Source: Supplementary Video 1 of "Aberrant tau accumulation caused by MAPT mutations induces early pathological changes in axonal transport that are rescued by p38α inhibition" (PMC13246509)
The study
The authors set up two-photon imaging through a cranial window to follow single organelles in cortical axons of living mice, and use it to ask how mutant tau and inhibition of the kinase p38 affect axonal transport.

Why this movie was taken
It is an example recording from the set-up of the method, in a wild-type mouse without mutant tau or drug. A virus (AAV) carrying BDNF-mScarlet under an excitatory-neuron promoter was injected into the secondary visual cortex (V2mm), whose neurons send axons to the lateral parietal association cortex (LPtA). The LPtA was filmed 21 days later, under light isoflurane anaesthesia, about 100 µm below the surface. Single greyscale channel: bright signal is BDNF-mScarlet, which marks BDNF-containing secretory granules; the paper says very bright, large objects are likely cell bodies. Axons themselves are not separately labelled here. By the methods, frames are averaged to about 0.6 s each; playback is 20 fps (stated as 13×). No clock is printed. Scale bar 15 µm.

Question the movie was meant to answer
Can individual BDNF-mScarlet organelles be followed in the living cortex, and how do they behave over time?

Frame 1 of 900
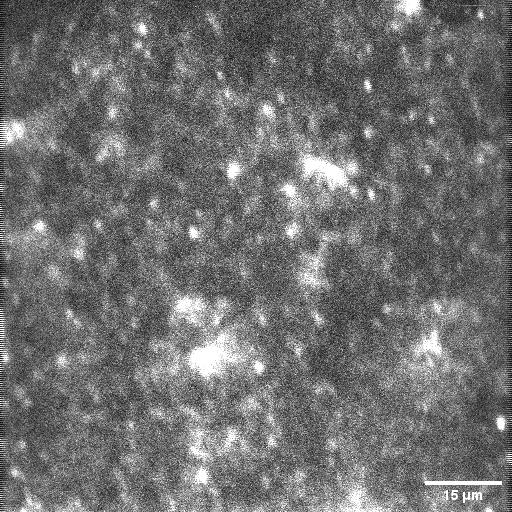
Excitatory neurons in V2mm are making BDNF-mScarlet and sending it into axons that reach LPtA, where this living tissue is being filmed. In such neurons, BDNF precursor is packaged at the trans-Golgi into dense-core granules about 100 nm across. Kinesins (KIF1A and kinesin-1) carry these outward along axonal microtubules, whose plus ends point away from the soma, and dynein carries them back. Granules also pause or are captured at en passant boutons, which hold a reserve that activity can release. The recording asks whether single granules can be followed in an intact brain, and which of them travel, pause or stay put.

At the start, the label is already spread through the neuropil as many separate puncta, roughly 1–2 µm across. That is far larger than one granule, as expected from optical blur, so a punctum could be a single granule or a cluster, perhaps in a bouton. The axons are unlabelled, so their paths will have to be inferred from movement. A few much brighter patches, 5–10 µm across, are probably cell bodies or parts of them, with BDNF concentrated in the secretory pathway; the hazier signal probably comes from granules and cells out of focus. One frame cannot separate moving granules from parked ones, nor give their direction.

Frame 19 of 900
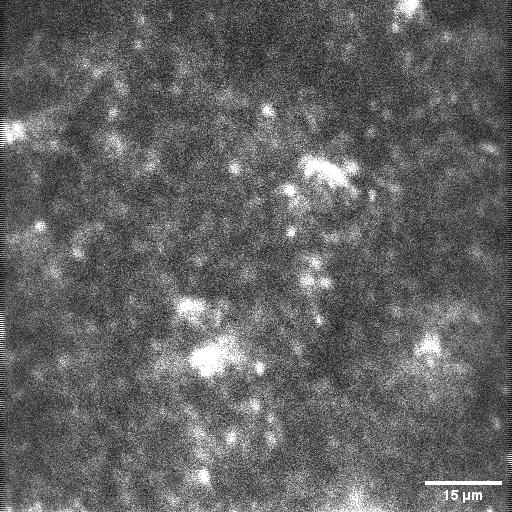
In at least two unlabelled axons, BDNF carriers are probably travelling by motor-driven transport. A punctum above the paired bright patches shifts steadily about 6 µm toward them over roughly 12 s, near 0.5 µm/s, while its neighbours hold position, so whole-tissue drift cannot explain it. Another cargo, beyond the bent patch, heads for the field's side edge at just over 1 µm/s. Those paces and consistent directions fit microtubule transport better than diffusion, though without knowing where the somata lie, kinesin and dynein cannot be told apart. The first carrier dims as it goes, perhaps because its axon slopes out of the focal plane. A third, less certain carrier seems to head the opposite way nearby before blurring.

Most surviving puncta, including several beside the largest bright patch, stay put, as parked granules or bouton clusters would. Many others fade in place across the whole field while the patches persist. Bleaching or a slight focus shift could do this, so the losses should not be read as BDNF release; a few puncta also become clearer, which favours some focus shift.

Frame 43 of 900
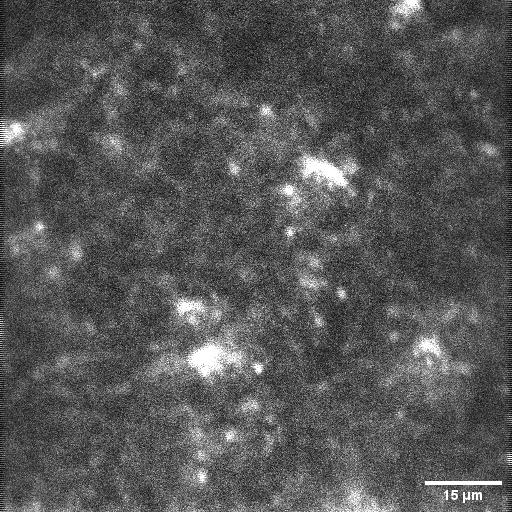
One BDNF carrier leaves a resting cluster, so a punctum that looks parked can become mobile. It belongs to the tight group of puncta between the large bright patches. It stays beside its neighbours for the first few seconds, then moves about 4 µm away over roughly 14 s, in steps: an opening run near 0.5 µm/s, a pause of about 5 s, then a second run near 0.3 µm/s in the same direction. The rest of the group and the punctum below it hold position, which rules out tissue drift.

Stop-and-go motion along a consistent path suggests motors engaging and stalling on one microtubule track. The cluster may be a bouton that had captured this granule, though it could also lie in a separate axon passing close by. The carrier looks sharper and brighter once clear, probably because its path rises into focus. Meanwhile the faster carrier covers about 11 µm to the field's side edge in roughly 10 s, about 1 µm/s, so some cargo travels without such stops. Most other puncta remain in place, so parked cargo still makes up most of what is visible.

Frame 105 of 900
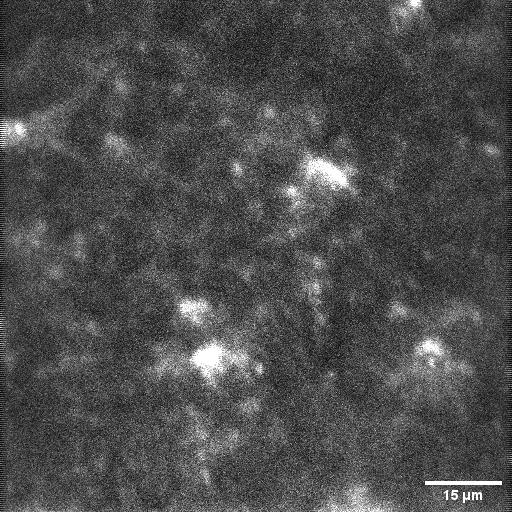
The BDNF carrier that left the cluster moves only about 1.5 µm farther in the first 6 s or so, then parks for most of the next 30 s. It now sits in clear neuropil rather than in an obvious group of puncta, so its motors have probably disengaged or it has been tethered at a site with little other labelled cargo. It dims steadily while parked and is barely visible by the end. Resting puncta and neuropil elsewhere dim smoothly too, so bleaching, perhaps with some focus shift, explains this better than release.

Other carriers run fast at the same time. One enters near the patch at the field's edge and covers about 24 µm in 10 s, near 2.2 µm/s; another comes in from the same side farther down and covers about 22 µm net at about 1.2 µm/s. Both pass through neuropil without joining a visible store, as long-distance axonal transport would.

The other puncta between the large patches hold their arrangement, apart from a small shared shift with the tissue. The edge patch sends out a hazy, tapering extension, which supports reading it as a cell body, probably with BDNF in a proximal process.

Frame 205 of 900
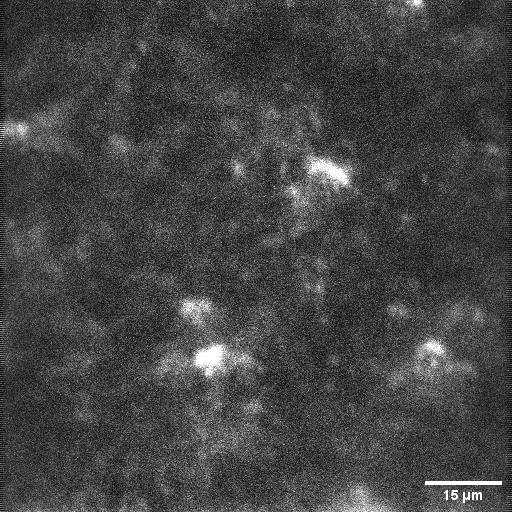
A BDNF carrier crosses a large part of the field in two fast legs with a halt between them. It enters from the side edge and runs about 26 µm past the small patch in 12 s, near 2.2 µm/s. Near the resting cluster its path turns sharply; it creeps and halts for about 8 s, then runs on for 17 µm in the next 12 s, near 1.5 µm/s, bypassing the bent patch. The sharp turn could be a bend or branch point in one axon, or two crossing axons with a second carrier taking over; the second leg is certainly one punctum. Either way the speed and persistence fit processive motors.

A separate cargo covers about 37 µm in 17 s, about 2.2 µm/s, on a straight path across the largest patch toward the patch above it. It does not stop there, so its axon probably runs over or under that cell.

The resting cluster keeps its arrangement while dimming, so its BDNF is probably held at boutons or other capture sites. The small punctum beside the largest patch fades without a visible departure, within about 30 s. Bleaching or defocus could explain that, as could departure out of plane, so it is not evidence of secretion.

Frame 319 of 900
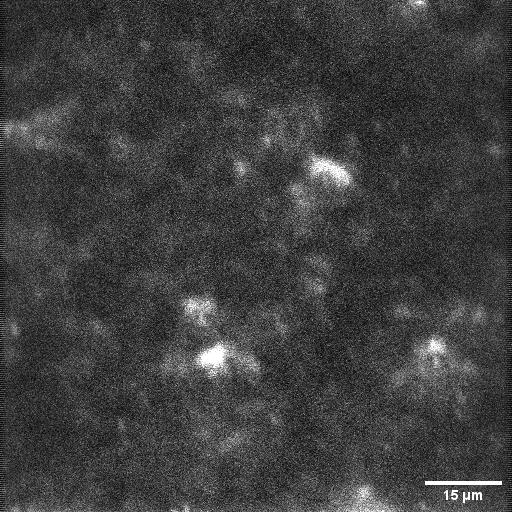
BDNF carriers pass through steadily, and one stops within view. It enters above the bent patch, covers about 13 µm at 0.7 µm/s, speeds up to about 1.1 µm/s, then halts in neuropil beside that patch for at least 9 s, still there at the end. Its motors probably stall or disengage at a local site, which could be a bouton on that axon. About 35 s into the interval a second, compact punctum just beyond the long-lived punctum moves away toward the paired patches; it stays visible over about 9 µm at 0.5 µm/s, so it is one carrier. A third runs beneath the largest patch, covering about 24 µm at 1.9 µm/s before slowing. The same label therefore travels at very different rates, probably in different axons.

Another bright punctum in open neuropil toward the small patch lasts only about 5 s, probably crossing the focal plane.

The resting group keeps its arrangement, consistent with stable capture. Beside the largest patch, a curved arm becomes clearer around a dark area. This could be BDNF-rich cytoplasm beside an unlabelled nucleus, brought into view by a small focus shift rather than by growth or new cargo.

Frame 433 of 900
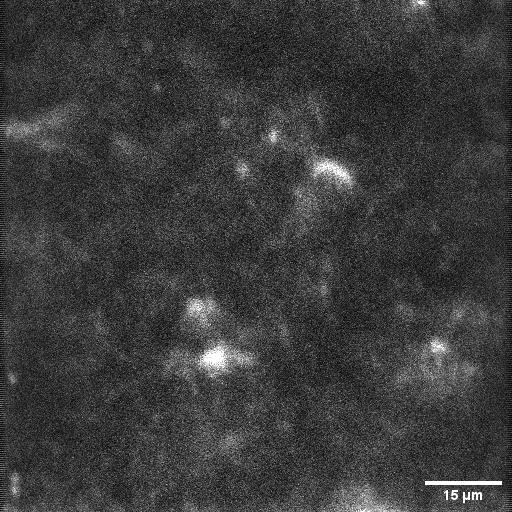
A BDNF carrier reaches the neuropil beside the bent patch in stop-and-go steps, along nearly the same path as the one that halted there before. It stays visible through a first run of about 8 µm at 0.5 µm/s, a pause of roughly 10 s, and a second run near 1 µm/s that ends next to the bent patch, so it is one carrier. The repeated path suggests a single unlabelled axon carrying successive granules in the same direction. The pause fits motors disengaging or stalling before another run. The earlier carrier had left or faded from its halting place near the start of this interval.

Traffic elsewhere is faster. On the far side of the largest patch, a cargo enters from the field's edge, pauses for about 4 s, then runs on, covering about 46 µm at an overall 1.5 µm/s.

The long-lived punctum stays where it was, and fainter ones beside and below the largest patch hold position for about a minute, as parked cargo would. The group between the large patches blurs without a clear departure. The arm beside the largest patch now looks straighter and the patch above it rounder, which favours a small focus shift and weakens the earlier reading of cytoplasm curving around a nucleus.

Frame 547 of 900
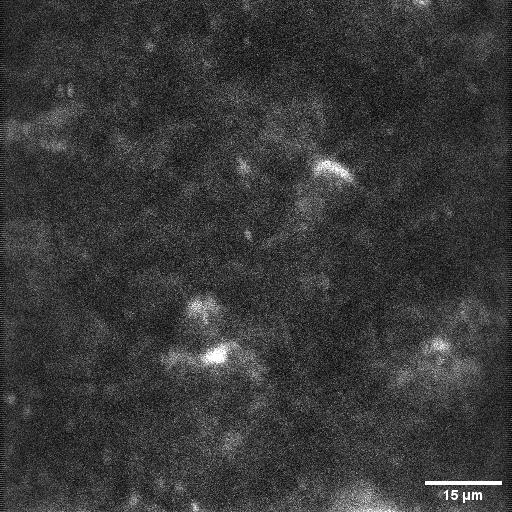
A BDNF carrier that had been parked is remobilised and makes a long run. The faint punctum beside the largest patch, already resting at the last note and held at that site for about two minutes in all, shifts only about 3 µm as it sharpens. It then leaves and covers about 18 µm in 18 s along a gently bending path toward the long-lived punctum, remaining visible throughout. It moves in bursts near 1.5 µm/s separated by a stall of about 5 s, and slows again at the end. So a granule can stay tethered for minutes and still be mobile cargo; what released it, and whether kinesin or dynein drives the run, is not visible.

The bright carrier beside the bent patch does not stay: it slows, then continues past the long-lived punctum without visible capture, while another crosses its path at over 2 µm/s. One more skirts the largest patch at about 2.5 µm/s and leaves toward the field's edge. Crossing paths suggest separate axons woven through the same neuropil.

The long-lived punctum stays put. The arm of the largest patch curves around a dark area again, so perinuclear cytoplasm is once more plausible.

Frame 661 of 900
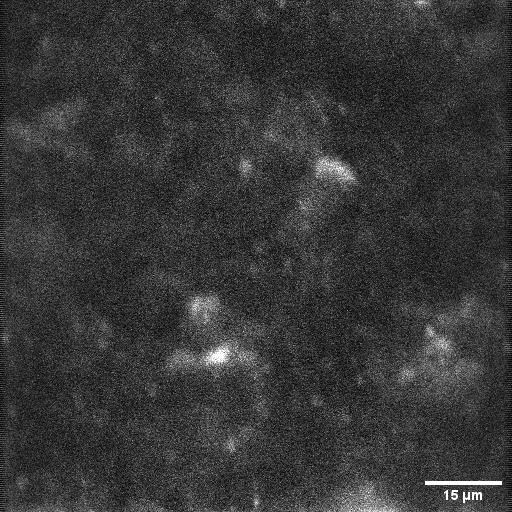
Two opposite movements meet the long-lived store along one path. A carrier comes down to the long-lived punctum at about 1.4 µm/s and merges with it; about 9 s later a brighter punctum emerges and retraces the path at about 1.2 µm/s. This could be one granule reversing, through a switch between kinesin and dynein, or two granules moving opposite ways in one axon. The long-lived punctum shows no lasting gain, so nothing was visibly captured. Before that, the previous runner passes within about 5 µm of this punctum at 1.3 µm/s and fades.

In the neuropil between the largest patch and the small patch, another carrier advances about 15 µm toward the level of the bent patch. It halts twice, for about 8–10 s each time, with runs up to 0.8 µm/s, so its net 0.3 µm/s hides stop-and-go motion. Near the end, a brilliant carrier instead enters from the side edge and reaches the small patch at about 2.4 µm/s.

Below the largest patch, a punctum sharpens at an already hazy site, through refocusing or the arrival of a carrier seen briefly about 10 µm away.

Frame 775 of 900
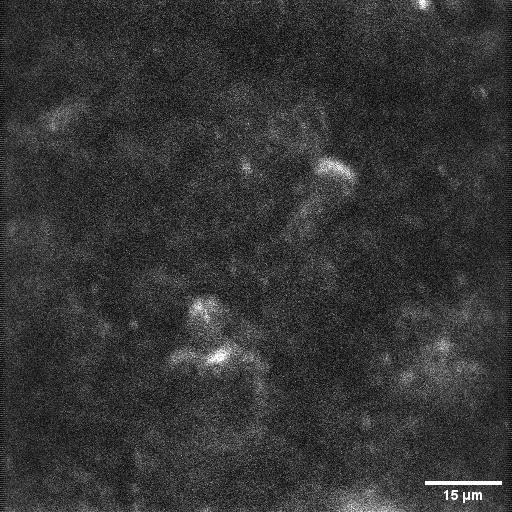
An unusually bright BDNF cargo travels across the centre of the field, pausing beside the rounded patch above the largest patch. It probably comes from beyond the bent patch, moving at about 1 µm/s, and passes along that patch's stalk-like extension. It then crosses open neuropil as a compact, brilliant punctum, covering about 19 µm in 12 s, near 1.6 µm/s. On the rounded patch's shoulder it halts for about 10 s and dims, then leaves in the same general direction, about 12 µm at just over 1 µm/s. It therefore looks like cargo in a passing axon rather than delivery to that cell or a flash of secretion. Its brightness suggests tightly grouped granules or a larger endosome or lysosome holding BDNF.

The carrier that had reached the small patch passes straight on toward the bent patch at about 2.3 µm/s. A fainter one advances about 12 µm toward the rounded patch from the opposite side, with runs near 1.4 µm/s around a pause of several seconds, then is lost.

The punctum that had sharpened below the largest patch is gone within 12 s, so it was probably passing cargo or briefly in focus. The long-lived punctum and the patches persist, so a stable store still coexists with traffic.

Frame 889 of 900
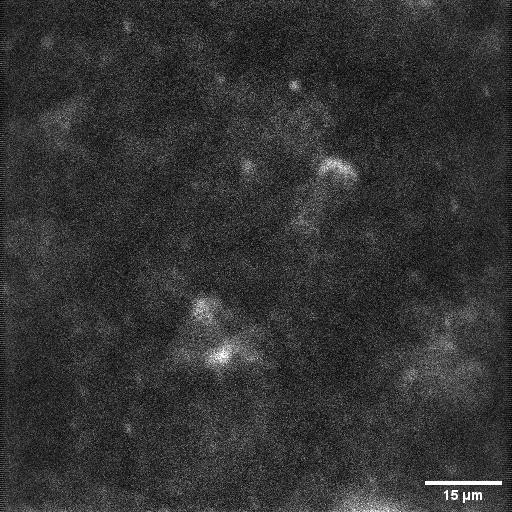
A BDNF carrier travels to the largest patch and then stalls. It crosses about 10 µm of open neuropil at 0.8 µm/s, reaches the patch's arm, and creeps only about 3 µm over the next 20 s before becoming indistinct. It is visible throughout the approach, so refocusing of the arm cannot account for it. Motor transport followed by a stall fits, but an axon crossing over the patch would look like arrival at the cell.

The brilliant cargo that had paused at the rounded patch runs on about 24 µm to the field's edge at 1.2 µm/s. Another compact spot then brightens within the rounded patch for about 30 s and vanishes; no arrival or departure is visible, so refocusing remains possible. Two puncta near the long-lived one are carriers on different paths, both at about 1.1–1.2 µm/s. They pass within several micrometres, and the store shows no obvious change.

In the last 9 s, a bright carrier leaves the edge of the bent patch at about 2 µm/s and lies above the long-lived punctum at the end. The patches keep their places while the curved arm fades, probably through defocus.

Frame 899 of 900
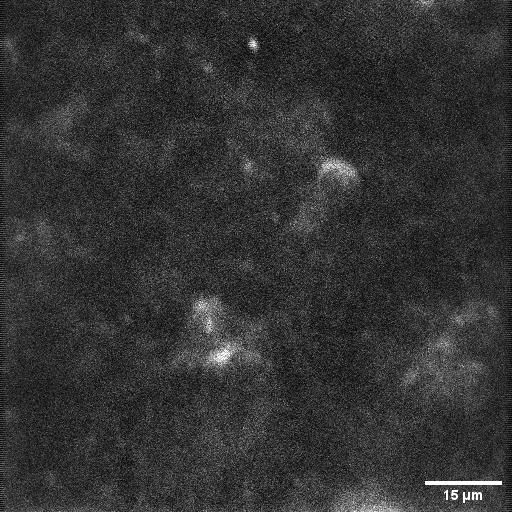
The BDNF carrier that had set off from the bent patch keeps running, and dense sampling leaves little doubt about its identity. The compact punctum seen above the long-lived one at the last note stays visible at every step as it moves about 11 µm along a nearly straight path away from the bent patch. Its roughly 6.5 s run averages about 1.7 µm/s, starting just above 1 and holding near 2 through the second half. Stationary patches rule out tissue drift, and the speed and persistence fit processive microtubule motors. Kinesin or dynein remains undecided because the soma's position is unknown. A fainter carrier near the field's edge probably moves at about 2.5 µm/s at the same time.

These speeds are close to or above the means of 1.5 and 1.1 µm/s, anterograde and retrograde, reported for NPY granules in thalamocortical axons of living mice (PMC9718525). The long-lived punctum holds its place, so individual cargo can be followed in the living cortex, with fast runs passing a persistent, immobile store.

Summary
Excitatory neurons in V2mm package BDNF-mScarlet into secretory granules and send them along axons into LPtA. At the start (0 min) many puncta fill the neuropil. Within the first 30 s one carrier moves at about 0.5 µm/s and another leaves a resting cluster in stop-and-go steps (frames 19–43), then parks until it fades around 1 min. Fast carriers cross the field throughout, many for 20–50 µm at about 1–2.5 µm/s, in several directions. Some halt and restart: a faint punctum beside the largest patch rests for about two minutes, then runs about 18 µm (frames 519–547). A very bright cargo crosses the centre, pauses about 10 s at the rounded patch and leaves (frames 709–807).

Most initial puncta are lost to view by about 1–2 min, while the patches and one long-lived punctum remain and drift 2–3 µm together. Neuropil, patches and parked puncta all dim smoothly, so bleaching probably explains most of the loss, with some focus change. It is not evidence of BDNF release.

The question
Yes. Individual BDNF-mScarlet puncta can be followed in living cortex, often over tens of micrometres (frames 143–219, 387–447, 649–685, 709–807 and 875–899). They behave in different ways: some run without stopping, some pause and restart (frames 373–433 and 519–547), and one remains parked throughout. About 30 clear tracks have typical running speeds of 1–2.7 µm/s. That is close to or faster than NPY granules in mouse cortical axons in vivo (PMC9718525), and mostly faster than BDNF-GFP in cultured cortical axons, 0.73 µm/s (PMC1180452).

A punctum need not be a single granule. Without labelled axons or a known soma position, anterograde and retrograde runs, and the motors, cannot be told apart. Bleaching of parked cargo prevents a reliable mobile fraction.

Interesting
1. Late carriers can outshine parked cargo: at frame 899 the runner is brighter than the fading long-lived punctum. Travelling granules may arrive unbleached from outside the field, while parked ones bleach and exchange slowly. Confidence is moderate, since focus or cargo size could mimic this. Photobleach a bouton and follow recovery in volume, with axons labelled.

2. At the long-lived punctum, one carrier arrives and, about 9 s later, a punctum leaves along the same path (frames 585–633), with no lasting gain in the store. This may be one granule reversing or two granules moving opposite ways in one axon. Confidence in the movements is high, in a reversal low. Test with faster imaging, an axon fill and a synaptic marker.

3. The bent patch forms a crescent (frames 433 and 899), and the largest patch sometimes has an arm around a dark area. These could be BDNF-rich cytoplasm beside nuclei, from locally or retrogradely infected neurons, or cells that took BDNF up. Autofluorescent lipofuscin is another possibility. Confidence is low. Test with z-stacks, nuclear and cell-type staining, and uninfected controls.

